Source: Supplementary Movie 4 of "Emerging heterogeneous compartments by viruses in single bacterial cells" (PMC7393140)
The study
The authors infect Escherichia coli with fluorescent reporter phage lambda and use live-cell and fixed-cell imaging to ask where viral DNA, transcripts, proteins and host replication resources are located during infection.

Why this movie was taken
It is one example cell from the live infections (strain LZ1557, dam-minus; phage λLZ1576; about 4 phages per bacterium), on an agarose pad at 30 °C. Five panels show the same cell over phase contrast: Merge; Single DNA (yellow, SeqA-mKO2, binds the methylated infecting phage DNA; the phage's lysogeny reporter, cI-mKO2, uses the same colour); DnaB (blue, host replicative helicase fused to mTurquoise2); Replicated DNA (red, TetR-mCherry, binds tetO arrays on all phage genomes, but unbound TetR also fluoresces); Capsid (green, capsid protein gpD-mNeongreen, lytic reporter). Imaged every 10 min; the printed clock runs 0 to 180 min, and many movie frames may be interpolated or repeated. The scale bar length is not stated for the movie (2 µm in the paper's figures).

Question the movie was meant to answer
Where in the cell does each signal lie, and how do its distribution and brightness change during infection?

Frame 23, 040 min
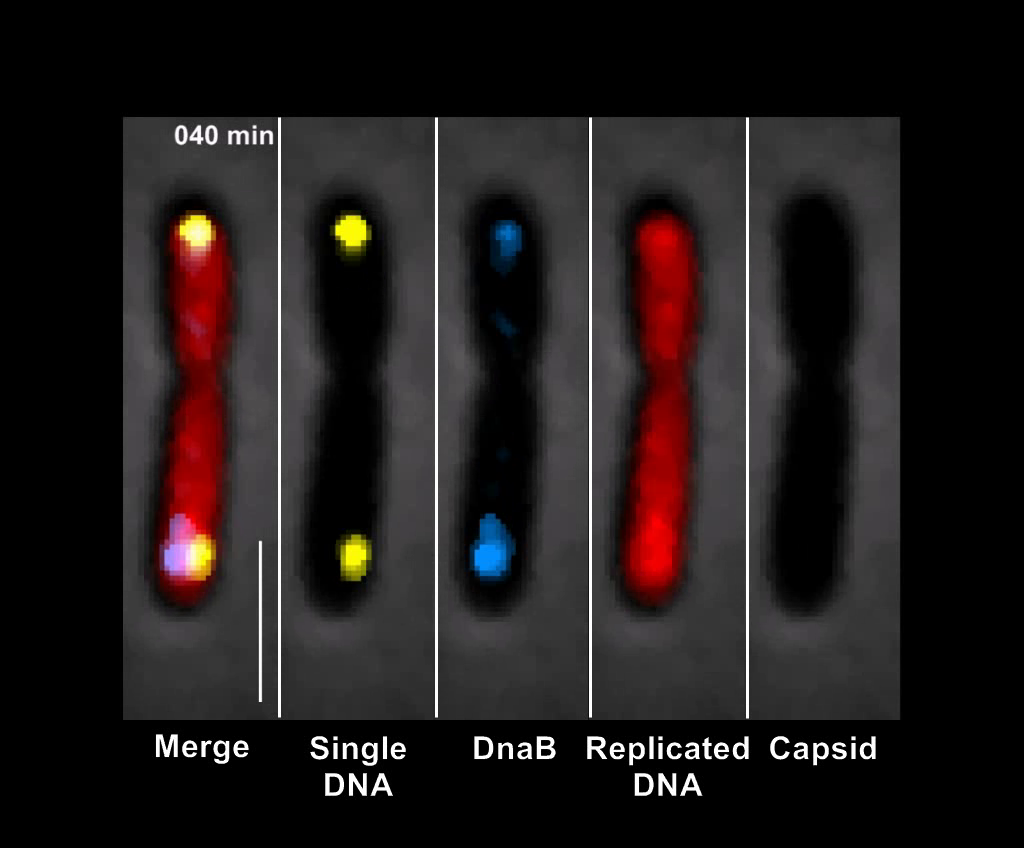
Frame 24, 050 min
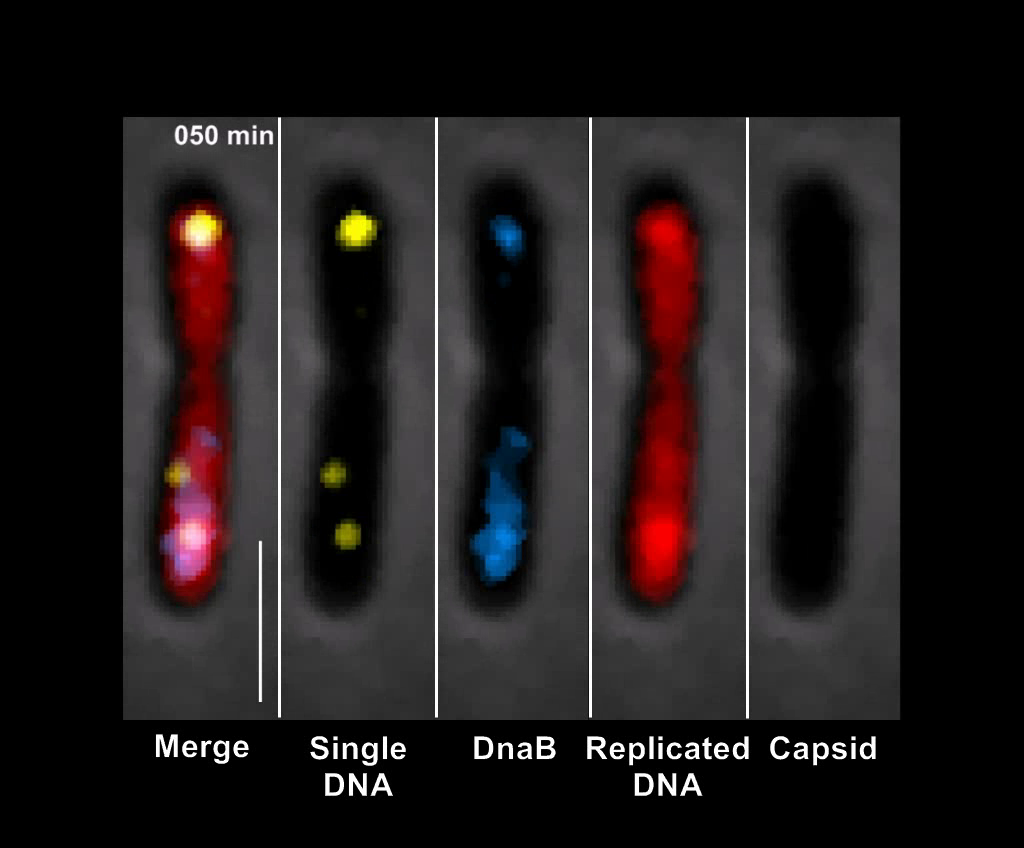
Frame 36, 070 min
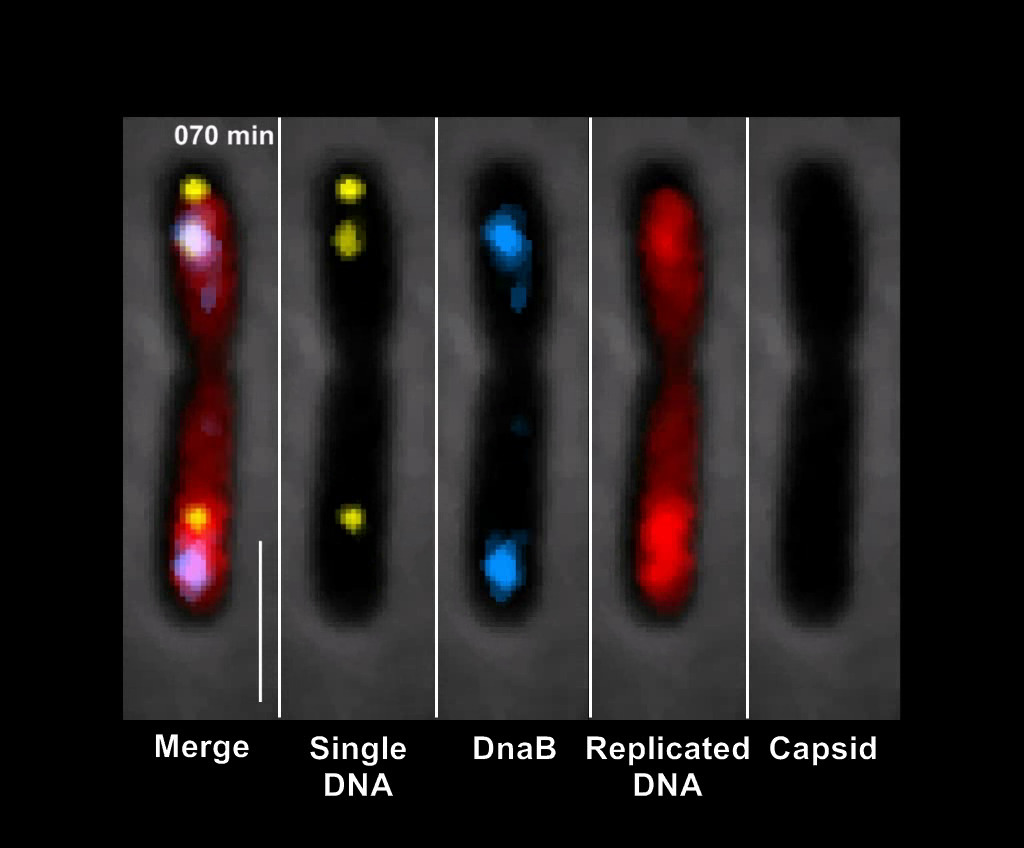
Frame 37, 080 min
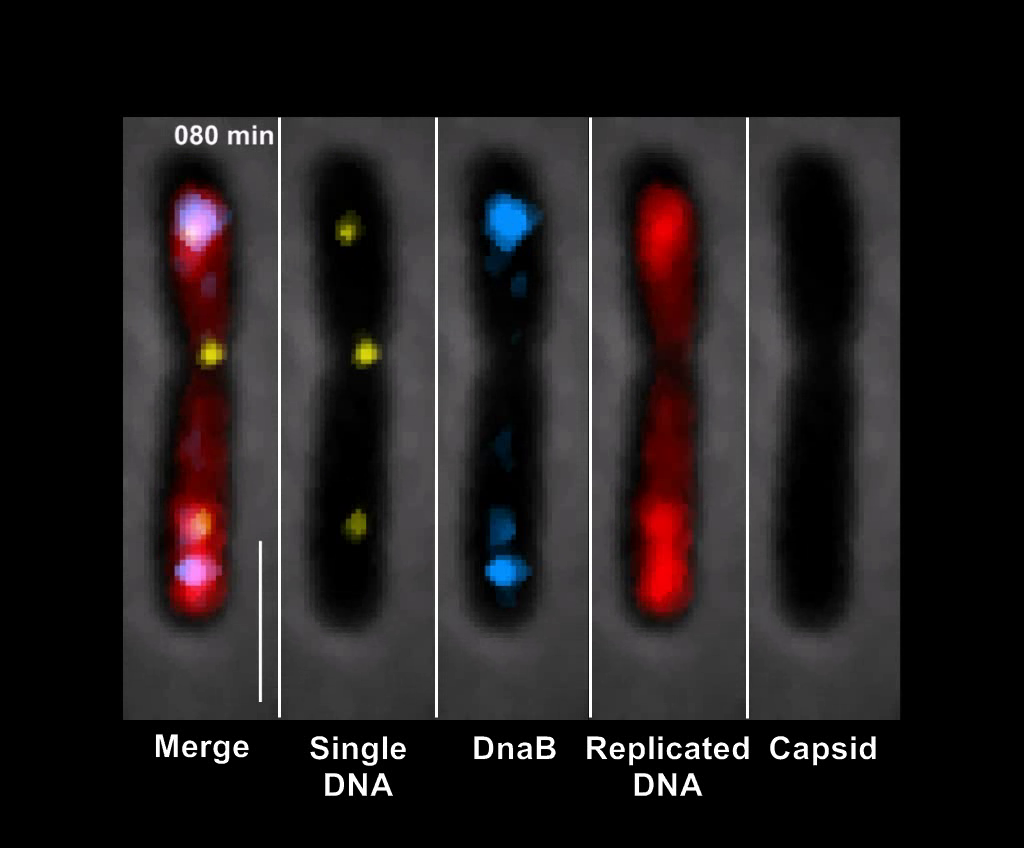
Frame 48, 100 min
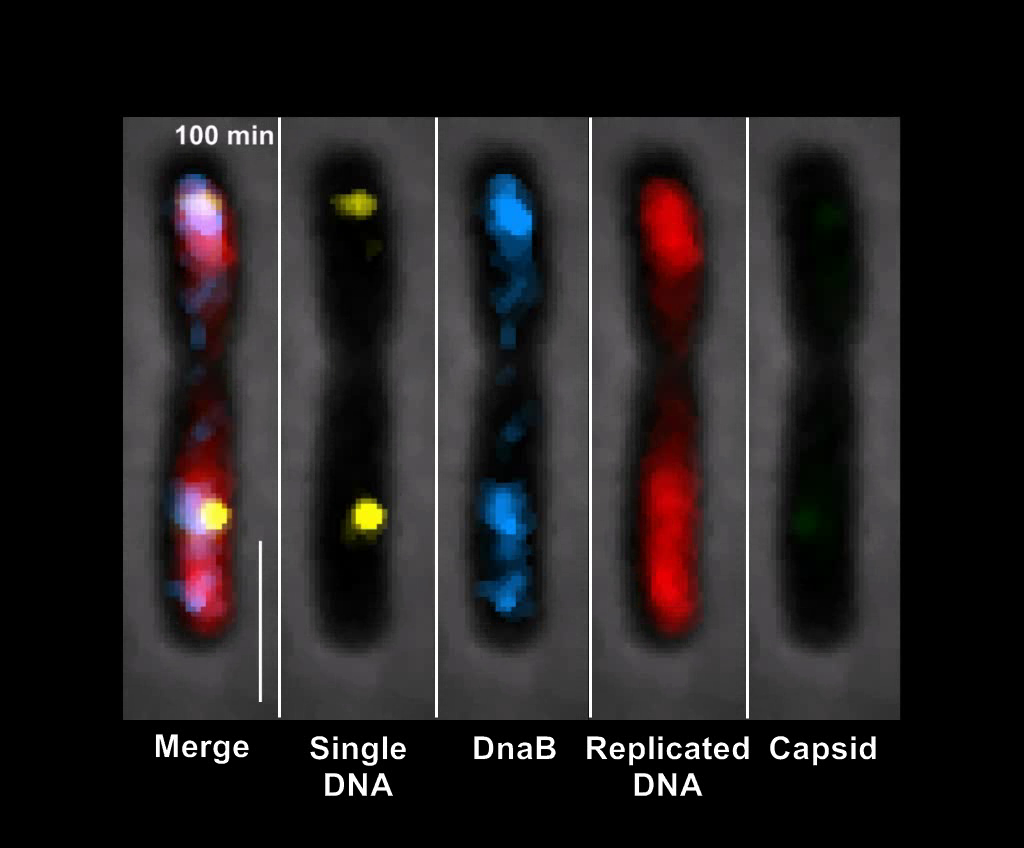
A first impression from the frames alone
A SeqA-marked focus may pass from one half of the dividing cell into the other. Frames: a SeqA focus lies off the pole at the cell edge at 60 min, with a faint trail back to the pole. At 70 min one focus is at the extreme tip, at 80 min one is at the constriction, at 90 min one is at the edge inside the other half, and at 100 min that half has one much brighter focus. The tip, constriction and edge foci show no matching DnaB or TetR peak, unlike the resident foci. Inference: an unreplicated methylated λ genome may travel along the cell periphery, cross a still-open constriction and join another genome. That would mean co-infecting phages in a predivisional cell are not fixed to the half they entered. Established: SeqA needs methylated DNA for strong binding and this host makes none, so new strongly marked foci are not expected. Identity is unproven at 10 min sampling; SeqA clusters or something on the cell surface could look the same.

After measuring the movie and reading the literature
Infecting phage DNA may cross a pinched cell
In one bacterium pinched at the middle, a spot marking infecting phage DNA appears at the pinch and ten minutes later a similar spot lies in the lower half, but pictures taken ten minutes apart cannot show where it started or that it is the same spot.

The tests that would settle this cannot be run on the movie: no fast tracking, z-stack, septum marker or separately marked phages. What follows concerns one cell and five images.

Lambda DNA entering a dam-minus host is the strongly methylated DNA there, so SeqA-mKO2 marks it as a spot. In this lytic cell two phage zones grow in the two halves of a cell with a waist. The first reader proposed that one marked DNA passed from the upper to the lower half.

The spots are real. Each image is one 10 min time point, repeated. Measured from the waist, they lie at -143, -75, +173 px at 60 min; -174, -123, +155 at 70; -126, -4, +167 at 80; -154, +102, +150 at 90; -159, +153 at 100. The waist and +102 spots have almost no DnaB and little TetR. The two lower spots at 90 min sum to 157 and the single one at 100 to 178, compatible with merging.

A crossing is the simplest reading. Upper yellow falls 176 to 36 as the waist spot appears; lower yellow rises 34 to 157 as it goes. Movie 2 shows a spot passing midcell at 40-60 min, before constriction. No other movie shows one caught at a waist: 0 of 2.

Much speaks against certainty. The lower half had its own spot at 50 min at the same +102 distance and could have sent it to the waist and back. At 60-70 min the apparent path runs away from the waist. The upper half later goes 94-26-195 with no partner, so brightness cannot give origin. The 70-80 min jump must be 1.5-2.1 µm if the bar is 2 µm, above the largest steps elsewhere. In Movie 2 a spot stayed beside a waist for 50 min. The waist is 0.5-0.6 µm at 80-90 min but narrows later, so open cytoplasm is inferred. Late ejection is less likely; clusters without phage DNA are disfavoured by uninfected cells. 'Unreplicated' is not shown, because a parental strand freed by replication looks identical.

The source plots the midcell point in Fig. 1h, while Fig. 1g skips 80 and 90 min and the text says nothing of it. Its Supplementary Discussion already says phage DNAs can move throughout the cell and coalesce before replication. Left as possibly new is a move after both zones are active. One cell makes this a lead: crossing about 45%, the post-replication reading about 22%.

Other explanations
1. A lower-half spot visits the constriction and returns (about 22%). For: that half had an extra off-axis spot at 50 min at +102, the distance seen at 90; 60 min lower sum 116 is close to 34+65=99 at 80, so no import is needed. Against: only 66 seen at 70 min; it needs a 2.0 µm jump and a separate cause for the upper loss.
2. Different DNAs each time, moving in and out of focus or changing SeqA load (about 13%). For: single plane, large unpaired intensity changes, whole-cell dip at 80 min. Against: compact bright spots in consecutive images.
3. Late DNA ejection near midcell (about 8%). For: infection mixture put straight onto the pad; arrival times vary (PMC5303824). Against: first SeqA appearance is almost all 0-40 min, near zero at 70-80 (Supplementary Fig. 3a; first spot per cell only).
4. SeqA cluster without phage DNA, or an object on the surface (about 12%). For: reviewer raised aggregation; off-axis positions. Against: uninfected cells lack compact spots, though their contrast differs.
5. Display artefact: very unlikely for the spots, since the published kymograph shows the midcell point; clipping does affect sums. Channels are taken in sequence, so a moving spot can miss its DnaB or TetR partner.

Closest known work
Nearest opened: PMC7393140 (source). Same cell, same midcell point in Fig. 1h; says phage DNAs can roam and coalesce before replication. Left as possibly new: one DNA changing halves through a constriction after both zones have gathered DnaB and TetR.
PMC5300877 (opened, passages): SeqA-labelled lambda DNA tracked at 5 min with attB; says labelled DNA may diffuse throughout the cell; no constricted cell or change of halves in the passages read.
PMC5303824 (opened, passages): SeqA-mKO2 foci, late-appearing and non-replicating phage DNA, variable arrival; supports the late-arrival rival; no crossing in the passages read.
PMC3961180 (abstract only): Kil blocks Z-ring assembly.
Shao, Hawkins and Zeng, Biophys J 2015, and Tal et al., PNAS 2014: cited by the supplement for DNA motion; not found by search, not read, and the first may already show such tracks.

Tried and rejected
Interpolation: rejected; images are discrete 10 min steps. Brightness conservation as proof: rejected, the upper half shows an unpaired 94-26-195 change at 100-120 min and the whole cell dips at 80. Low DnaB as identity mark: rejected, the lower resident at 70 min also reads 0. A permanently wide waist: withdrawn, it narrows to 20-32 px at 160-180 min. Movie 6 as control: rejected, its yellow is attB. TetR at the waist (31 at 80 min against 236-246 maxima) not used as proof of an open septum, since blur could give it. Spots at 130-180 min not used because cI-mKO2 or rising SeqA may contribute. First threshold run clipped the upper tip; redone in a check.

